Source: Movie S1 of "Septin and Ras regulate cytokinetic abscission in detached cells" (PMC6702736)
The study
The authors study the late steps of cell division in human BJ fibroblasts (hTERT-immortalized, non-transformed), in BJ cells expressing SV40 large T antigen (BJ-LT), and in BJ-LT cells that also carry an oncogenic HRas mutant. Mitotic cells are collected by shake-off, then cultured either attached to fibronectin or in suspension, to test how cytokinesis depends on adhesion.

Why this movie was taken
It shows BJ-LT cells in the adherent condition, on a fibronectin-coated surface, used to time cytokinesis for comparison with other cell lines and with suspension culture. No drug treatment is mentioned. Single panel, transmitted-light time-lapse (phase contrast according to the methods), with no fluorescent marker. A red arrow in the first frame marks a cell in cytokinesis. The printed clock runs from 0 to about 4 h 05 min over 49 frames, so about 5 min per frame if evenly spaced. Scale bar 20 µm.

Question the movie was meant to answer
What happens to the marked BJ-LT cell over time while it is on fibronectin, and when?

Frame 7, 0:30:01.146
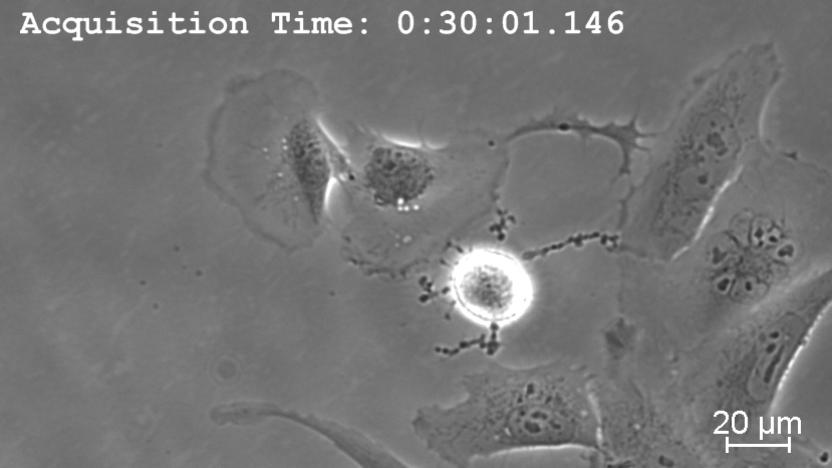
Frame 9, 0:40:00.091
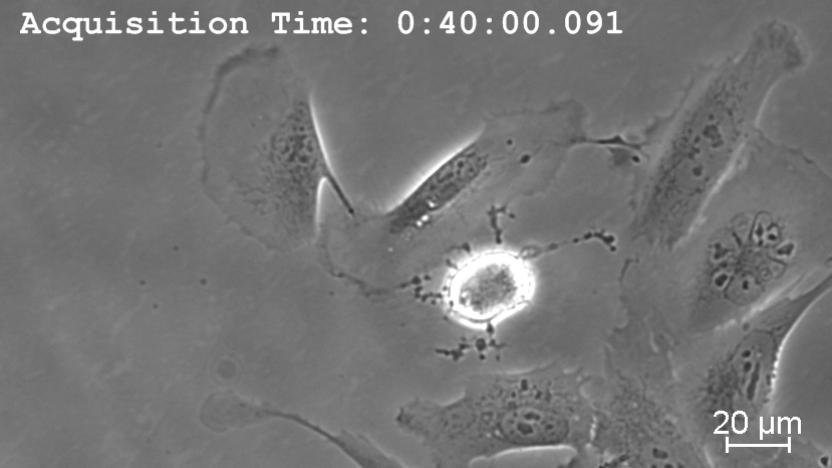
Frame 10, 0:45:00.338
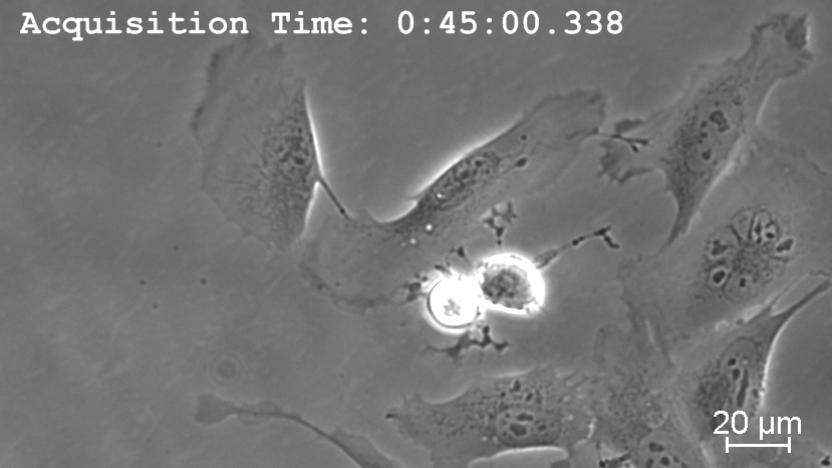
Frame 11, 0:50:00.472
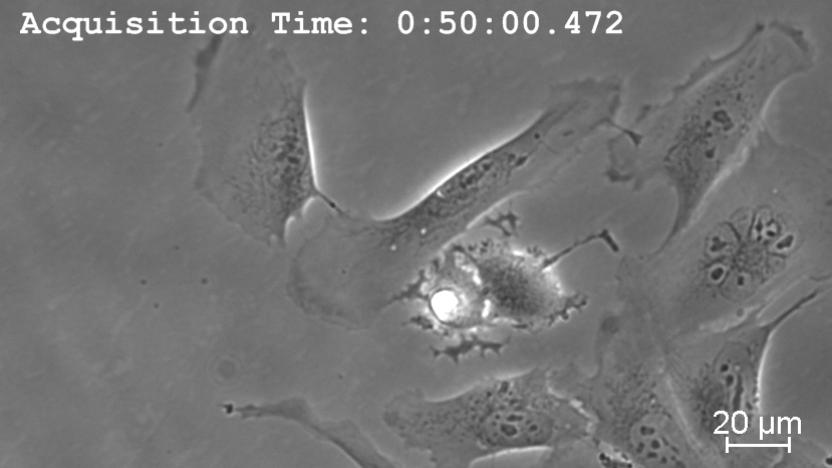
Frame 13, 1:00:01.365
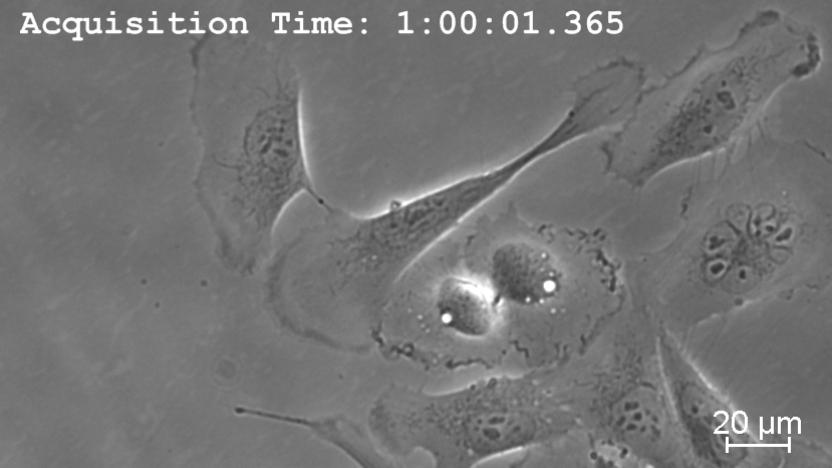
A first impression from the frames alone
Distant retraction-fibre patches seem to reactivate as furrowing occurs, before the cell body's lamella reaches them. Seen: the patches around the round cell are beaded chains through frame 9. In frame 10, with the body still two haloed lobes, several have become angular, webbed and star-shaped, and by frame 13 the new lamellae have overrun most of them. The marked cell shows a parallel: the near end of its process fans into a star by frame 3, while its daughters are only starting to spread. Known: falling Cdk1 activity at mitotic exit restores adhesion and protrusion. Inference: the patches may be connected outposts that receive the mitotic-exit signal and start protruding locally, so respreading may begin at remembered sites as well as at the body. Two cells behaving alike makes this more than a single accident, though membrane flowing back along the fibres could do the same.

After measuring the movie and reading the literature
Membrane patches flatten early around a dividing cell
As one rounded cell began to split, two of the four beaded membrane patches around it, both close to the cell, lost their beads and turned into flat, angular sheets within one or two five-minute frames, while the farthest patch did not fan out.

The tests that would decide this claim cannot be run on this movie: order (furrow and webbing share one five-minute interval), membrane continuity, local actin activity and cause. Two tests that could be run went against it: the one distant patch did not fan, and no clear repeat appeared in four other divisions.

What is seen concerns one BJ-LT cell. When it rounded up it left four beaded patches on the fibronectin. The south patch stayed beaded through nine frames while its beads moved about; in the next frame, as the cell furrowed, it was an angular sheet. The west patch filled in and was a web one frame later. So 2 of 4 patches changed, and only 1 of 4, the south one, with a bright gap still separating it from the body in frame 11.

The shape change is plain to the eye but the numbers are mixed. With a local background the south area steps from 584-661 to 824 px (similarly). With a fixed background there is no step, and the approaching halo could cause the difference. Thinning is consistent only in frame 11 (darkness 51 against 63-71), when the focus proxy was also falling. Bead count, solidity and flat fraction show nothing, small spikes occur in metaphase too, and the west patch became darker in frame 10.

The stronger wording fails. The south patch lies about 5 µm from the body edge, on a stalk; the west patch about 1 µm. The distant north-east patch, about 20 µm away, kept its area (341, 356, 378 px), became a smooth rod and shortened. The marked cell is no second case: its process is webbed in the first frame.

Two of the four movies opened begin after furrowing. In the other two, one division respreads without visible patches, two re-extend from the cell along the fibre, and one tail fans about ten minutes after the furrow, a partial match.

The best account is ordinary respreading along retained fibres at mitotic exit, with nearness to the body deciding which remnant flattens first. Local reactivation remains possible at about 18%, for this cell only. The nearest paper opened, PMC7614879, already states that fibres guide daughters into the mother's footprint; what is left is the brief web stage of one nearby patch. The source passages and Figs 3, 4 and 6 do not mention it; Figure S2 was unavailable, and classic work on postmitotic spreading was not reached.

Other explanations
1) Local reactivation of patches by the mitotic-exit signal (about 18%). For: outward spikes, gap in frame 11 (1 of 4 patches), 8 quiet intervals. Against: 0 of 1 distant patch fans; spikes also occur in metaphase frames; area gain vanishes with a fixed background; no repeat in 4 other divisions.
2) Body proximity or a hidden basal lamella reaching the patches by frame 10 (about 20%; stronger for west). For: 1 µm (west) and 5 µm (south) from the edge, halo glare. Against: gap at south in frame 11.
3) Metaphase remodelling continuing by chance (about 5%). For: beads regroup, NE cluster becomes a chain in frames 3-6. Against: no web in frames 1-9.
4) Halo, focus or illumination artefact producing the appearance (about 2%). For: halo can inflate the area, focus proxy falls from frame 11. Against: the angular outline is visible in unprocessed frames 10 and 11.

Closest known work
Nearest opened: PMC7614879 (passages). Same: retraction fibres persist in mitosis, act as a memory of interphase shape and guide daughter respreading into the mother footprint, with spreading within 10 min of anaphase. Left as possibly new: a patch near the body turning into a web before a continuous lamella is seen to reach it, in one cell.
PMC10104879 (passages): mitotic cells bind matrix but cannot reinforce adhesion or spread; retraction-fibre anchors suggested to be remodelled focal adhesions. It does not show patch spreading.
PMC6122981 (passages): CDK1 controls adhesion area; the passages read say nothing on respreading along fibres.
PMC9106588, PMC8490981 (not opened, search openings only): adhesion disassembly at entry; cortical polarization at exit.
Leads from memory, not reached by search: Mitchison 1992 on actin motility on retraction fibres; Cramer and Mitchison 1993 on postmitotic spreading; Dix 2018. These may already contain the event.

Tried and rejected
Dark-blob count, roundness, skeleton width, contrast variation and solidity: none separates frame 10 from frames 3-9. Fixed-background area: no step, which conflicts with the local-background step; the area gain is therefore not relied on. Flat-pixel fraction: no step. One script gave no output and was rerun in smaller parts. Distances in frame 11 are invalid because the body is no longer one bright object. Rejected: 'two cells behaving alike' (marked cell has no earlier frames) and 'distant patches' (NE does not fan). Movie S10 frames 200-208 were not a usable division.
Tests needed and not possible here: 10-20 s imaging for order, actin or Rac marker for local activity, membrane marker for continuity, laser cutting for independence, acute Cdk1 inhibition for cause.

